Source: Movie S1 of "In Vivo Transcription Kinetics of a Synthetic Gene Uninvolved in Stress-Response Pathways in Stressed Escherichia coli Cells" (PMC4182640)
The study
The authors follow RNA production from a probe gene in single living E. coli DH5α-PRO cells, in optimal medium, after a mild acidic shift (MES, pH 5.0) or under oxidative stress (0.6 mM H2O2), and ask whether stress alters its kinetics.

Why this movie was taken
It is an example time series of one cell, contrast enhanced; its condition is not stated. The probe gene, on a single-copy F plasmid under the lac/ara-1 promoter, encodes mRFP1 followed by 96 MS2 binding sites. MS2d-GFP, made from another plasmid, binds this RNA, so tagged RNA appears as bright fluorescent spots over the weaker glow of unbound reporter. Single confocal GFP channel, greyscale, one panel, 100× objective, 37°C, cells on an agarose gel pad under flowing medium with inducers. The paper states one image per minute for up to 4 h. The upper-left number (3018 to 7700) is probably time in seconds; the upper-right number (4) is unexplained. No scale bar.

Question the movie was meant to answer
How do the number, brightness and position of tagged RNA spots in a single cell behave over time?

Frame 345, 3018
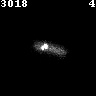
The cell is already carrying probe RNA: transcripts coated with MS2d-GFP form one intense, two-lobed patch about a third of the way along the rod from one end, while unbound reporter fills the rest of the cytoplasm with a weak, grainy glow.

Inducers relieve LacI repression and activate AraC at the lac/ara-1 promoter, letting RNA polymerase transcribe the single-copy F plasmid. Each full transcript carries 96 hairpins that bind many MS2d-GFP molecules, so a single RNA stands out as a spot (PMC3191489). In other work this coat largely protects the RNA from degradation, so spot intensity tends to step up with each new transcript rather than fall with normal mRNA turnover. The intervals between steps report how often the promoter fires, which is what the study compares between optimal medium and stress.

The lead-up shows a spot bright near the opposite pole at clock 1159, lost as the cell blurred, back there from 1641, and a third of the way along this end by 2180, where tagged RNA has mostly stayed. Identity across the blur is inferred. Two separate spots at 2480 to 2600, with the notch now, suggest at least two complexes, but the saturated display prevents counting RNAs. Holding a site away from the poles, where such bulky complexes often collect because the nucleoid excludes them, could mean the RNA is near its plasmid or in a DNA-poor gap; neither plasmid nor nucleoid is labelled. The rod shows no clear division constriction.

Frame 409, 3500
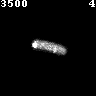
The tagged RNA has relocated to the nearer cell pole, where its patch has briefly come apart into two spots. The RNA remained about a third of the way along the rod until clock 3138, was only a diffuse brightening near the pole at 3200, and was a bright patch at the pole by 3258. A move across roughly a quarter of the cell within two minutes, followed by partial confinement, fits a bulky RNA–MS2d-GFP complex diffusing out of the nucleoid region and being held in DNA-poor polar cytoplasm. In other E. coli work, nucleoid exclusion explains such polar retention; here it is an inference.

At 3438 one spot lay at the pole and another about a fifth of the way along, against the cell's side, before a single polar spot remained at 3500. This supports at least two complexes that move partly independently, so the hold at the pole is loose.

A faint speck near the cell edge, toward the opposite pole, could be a new transcript gathering reporter, but must persist to count. The cytoplasmic glow rose as the cell outline sharpened, so focus or contrast scaling may explain it better than newly made MS2d-GFP.

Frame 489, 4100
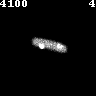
The cell now holds tagged RNA in both halves, and at one moment three spots were resolved. A second bright complex appeared between clock 3860 and 3918, about three-quarters of the way along the rod, and is still near the opposite pole at 4100. At 3982 two spots were separate at the original end while this one shone at the other, so the cell carries at least three complexes. The new spot may be a fresh transcript, since in this system tagged RNA is detectable shortly after it is made (PMC3191489). An existing complex entering the focal plane is equally possible, because the cell was dim and blurred from 3618 to 3860 and sharpened just as the spot appeared. The earlier faint speck was still visible at 3560 but lost in the blur by 3798, so it cannot be linked to this spot.

The original RNA keeps leaving and regaining its pole: it lay inward as two spots at 3560 and 3618, was near the pole at 3678 to 3738, about a fifth of the way along at 3798, at the pole at 3860 and 3918, and more than a quarter along, against the cell's side, by 4038. The single spot there now probably reflects overlap or one complex leaving focus; RNA loss is less likely, given MS2d-GFP protection.

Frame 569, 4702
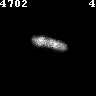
The tagged RNA has dropped out of sharp view, but the cell has probably not lost it. Both complexes were still present and mobile at clock 4340: the larger had crossed the cell's width by 4219, staying about a quarter to a third along the rod, while the smaller moved inward from near the opposite pole to roughly two-thirds along. Neither stayed at a pole, so any nucleoid exclusion here allows considerable wandering.

The smaller complex was undetectable by 4400 and the larger by 4460, just as the whole cell dimmed and its edges blurred. A compact spot then returned for a single image at 4520, about 15% of the way along at the cell's side, and was gone again at 4580. Such a brief return in a still dim cell fits a tagged RNA passing in and out of the focal plane, and argues against wholesale RNA decay. The glow has since recovered with edges still soft, and two diffuse brighter zones now lie near the positions the complexes held at 4340, possibly their defocused light. Missing spots here cannot be used to time transcription.

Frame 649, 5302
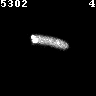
The tagged RNAs are back, and have gathered at the original pole. A sharp spot returned by clock 4761 about a quarter of the way along the rod, and a second by 4886 about two-thirds along. Both are close to where spots were last seen, so the same protected complexes probably came back into focus. New transcripts or entry from another depth remain possible, but wholesale RNA decay is now unlikely.

The farther complex then moved toward the first, lying near midcell by 5000. They met as one irregular patch at 5059, with a small extra lobe that may be a third RNA but did not stay separate. The patch was two-lobed across the cell at 5120 and compact at 5178, reached the pole by 5240, and is two-lobed there at 5302. A shift of about a fifth of the cell within a minute, by all visible tagged RNA, could mean the complexes travelled together, but meeting need not mean binding: independent diffusion and shared exclusion by the unlabelled nucleoid could bring them together. With the display saturated, this merging shows that spot number alone can fall without RNA loss, and gives no clear evidence of new transcription.

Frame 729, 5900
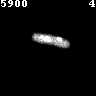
The cell now shows tagged RNA in both halves again, because a weak second complex has brightened about two-thirds of the way along. The main cluster held the original pole through clock 5479, moved inward at 5539 and 5600, was back near the pole from 5660 to 5840, and by 5900 lies about a quarter to nearly half of the way along the rod. Such excursions fit weak, reversible polar retention.

A faint brightening was visible about two-thirds along from 5362. It became a small spot at the cell's side from 5539 to 5660, weakened nearer the cell's midline from 5720 to 5840, and is a much brighter spot against the opposite side at 5900. Because it was already there while the cluster sat at the pole, one complex staying at this level and crossing the cell's width is more likely than an RNA newly detached from the cluster. The unbound glow and cell outline stayed steady, so whole-cell refocusing does not explain the brightening; MS2d-GFP loading onto a new transcript, or a local shift in depth, could.

The two remaining lobes plus the separate spot fit at least three complexes. Transcription is plausible, but its timing remains unresolved.

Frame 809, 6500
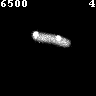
The cell is now holding its tagged RNA in two separate, fairly stable places. The main cluster went from between a quarter and nearly half of the way along the rod to the original pole by clock 5960, and was at that pole each time it was seen through 6500, shifting across the cap. Both lobes covering that distance within about a minute weakly suggests that the complexes are associated, though fast independent diffusion and overlap would look similar. The stretched outline at 6198 still fits more than one complex.

The second complex has persisted about two-thirds along, mostly against the cell's side, so it is a lasting tagged RNA rather than a flicker. Its saturated core is about twice as large as at 5539 to 5660, although the unbound glow has hardly changed. It may have bound more MS2d-GFP, gained a second transcript, or settled closer to the focal plane, so production is plausible but not proven. Nucleoid DNA may confine it against the envelope or in a gap between DNA masses, or it may remain near its plasmid; neither is labelled. No additional spot persists.

The rod shows no constriction. It had lengthened only slowly, by roughly 7% between 4100 and 5900.

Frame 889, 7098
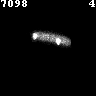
The cell still holds its tagged RNA at two main sites, but the polar hold has again proved reversible. The main cluster stretched inward from the pole at clock 6558, was compact there at 6618 and 6683, spread over the cap as two lobes at 6740, then lay about a third of the way along by 6804 and a quarter along at 6858 and 6920. At 6978 only a faint spot remained near that pole, with a dim patch at 7040, before a bright one reappeared at the tip by 7098. The cluster probably left and re-entered the focal plane; brief overlap with the other complex, or a new transcript at the pole, is less likely but possible.

The second complex kept enlarging to about 6740 under a steady reporter glow, which fits bound reporter or RNA being added there, though local depth could contribute. It crossed the cell's width between 6858 and 6920 while staying roughly two-thirds along. My earlier idea of confinement against the envelope is therefore weakened: a DNA-poor gap spanning the cell fits better, though no nucleoid is labelled.

The reporter glow has dimmed since 6740 while the cell edges softened, so focus explains it better than bleaching; earlier dips of this kind recovered. With no lasting third spot, new transcription remains unproven.

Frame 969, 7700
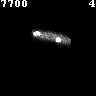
The cell keeps its tagged RNA at the same two sites, and the polar cluster now shows itself to be at least two separable complexes. That cluster was reduced to a faint speck at clock 7160, while the second complex stayed bright, but by 7220 it was back as two unequal spots, one near the tip and one about a fifth of the way along. Local movement out of the focal plane fits better than RNA decay. It was one compact spot at 7279, larger at 7398, split again into unequal spots on opposite sides of the cap at 7460, formed one elongated polar spot by 7580 and lies two-lobed along the rod at 7700.

This repeated splitting weakens my earlier suggestion of association: shared confinement in DNA-poor polar cytoplasm is probably enough. With the second complex shifting sideways but still about two-thirds along, at least three complexes remain well supported. The second complex was itself stretched along the rod at 7640, so it may hold more than one RNA. The larger polar patch at 7398 could include a new transcript, but a returning partner explains it equally well.

The far end has met the image's cropped edge since about 6320, so later length cannot be followed and positions along the rod are slightly overestimated.

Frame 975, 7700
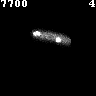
The cell has not visibly changed: the clock still reads 7700, and both tagged RNA sites and even the grain of the unbound reporter match, so this is the same recorded image still being held on screen, as every image is. The stillness therefore says nothing about the RNA complexes being immobilised or the promoter falling silent.

The recorded state is a two-lobed cluster near the original pole and a second complex about two-thirds along. Over the series so far, the tagged RNAs lasted but kept moving, which fits MS2d-GFP protection from decay together with loose, reversible confinement, probably by the unlabelled nucleoid. At least three complexes are well supported, but when any of them was transcribed is unresolved, because overlap, focus loss and saturation change the apparent spot number without any RNA being made or lost.

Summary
Inducers let RNA polymerase transcribe the single-copy probe gene. MS2d-GFP coats each transcript's 96 binding sites, making it a bright spot that, as known from other work, is largely protected from decay. The recording runs from clock 464 to 7819. A spot first bright near one pole at 1159 was seen there again from 1641 and lay about a third of the way along from the other end by 2180. At 3018 the cell held a two-lobed patch there, which reached the nearer pole by 3258 but did not stay. A second complex appeared about three-quarters along by 3918, and three spots were resolved at 3982. All sharp spots were gone at 4460 as the cell blurred; one flashed back at 4520 and they returned from 4761, so focus loss explains this better than decay. The complexes met at 5059 and lay at the original pole by 5240. From 5362 a weak complex about two-thirds along emerged and brightened, while a cluster repeatedly left and regained the pole, splitting at 7220 and 7460. Both sites remained at 7819. Nucleoid exclusion probably shapes these positions, but the nucleoid is unlabelled.

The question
Partly answered. Position is clearest: tagged RNAs move along and across the cell within minutes, visit one pole reversibly (3258, 5240, 7098) and later occupy two sites (5900 to 7819). Number is only a lower bound of three, resolved at 3982 and supported by the later splits beside a persistent second complex. Visible spots also fall to none (4460) and merge (5059) without showing RNA loss. Brightness is answered only roughly, because saturation hides the intensity steps that would mark new RNAs. The saturated core of the two-thirds complex grew several-fold between about 5300 and 6740 under a nearly steady glow. That suggests added reporter or RNA, but local depth could contribute. Production intervals and any stress effect cannot be read from this one cell.

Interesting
1. From 3258 the complexes repeatedly used one pole and none settled at the opposite tip, yet the earlier spot lay near that other pole at 1159 and 1641. The later preference could reflect shifting nucleoid placement, an old-pole difference or chance. Confidence is low with one cell. Label the nucleoid and track pole age in many cells.

2. A complex stayed about two-thirds along from 5900 to 7819, yet crossed the cell's width. It could occupy a gap between nucleoid lobes, or sit near its plasmid: F plasmids lie near midcell when single and near the nucleoid's quarter positions when there are two (PMC9662831), which could fall close to this site. Persistence is fairly certain, though identity across images is inferred; the cause is a guess. Image nucleoid, plasmid and RNA together, and compact the nucleoid to see whether the site shifts.

3. The cell showed no constriction over about two hours (if the clock is in seconds) and lengthened by only about a quarter between 464 and 5900, including roughly 7% between 4100 and 5900. At that pace doubling would take over four hours, so growth may be slowed by stress, reporter burden or illumination. Confidence is moderate, because focus varies and the far end is cropped from about 6320. Compare uncropped phase-contrast growth across conditions, with and without induction and laser exposure.

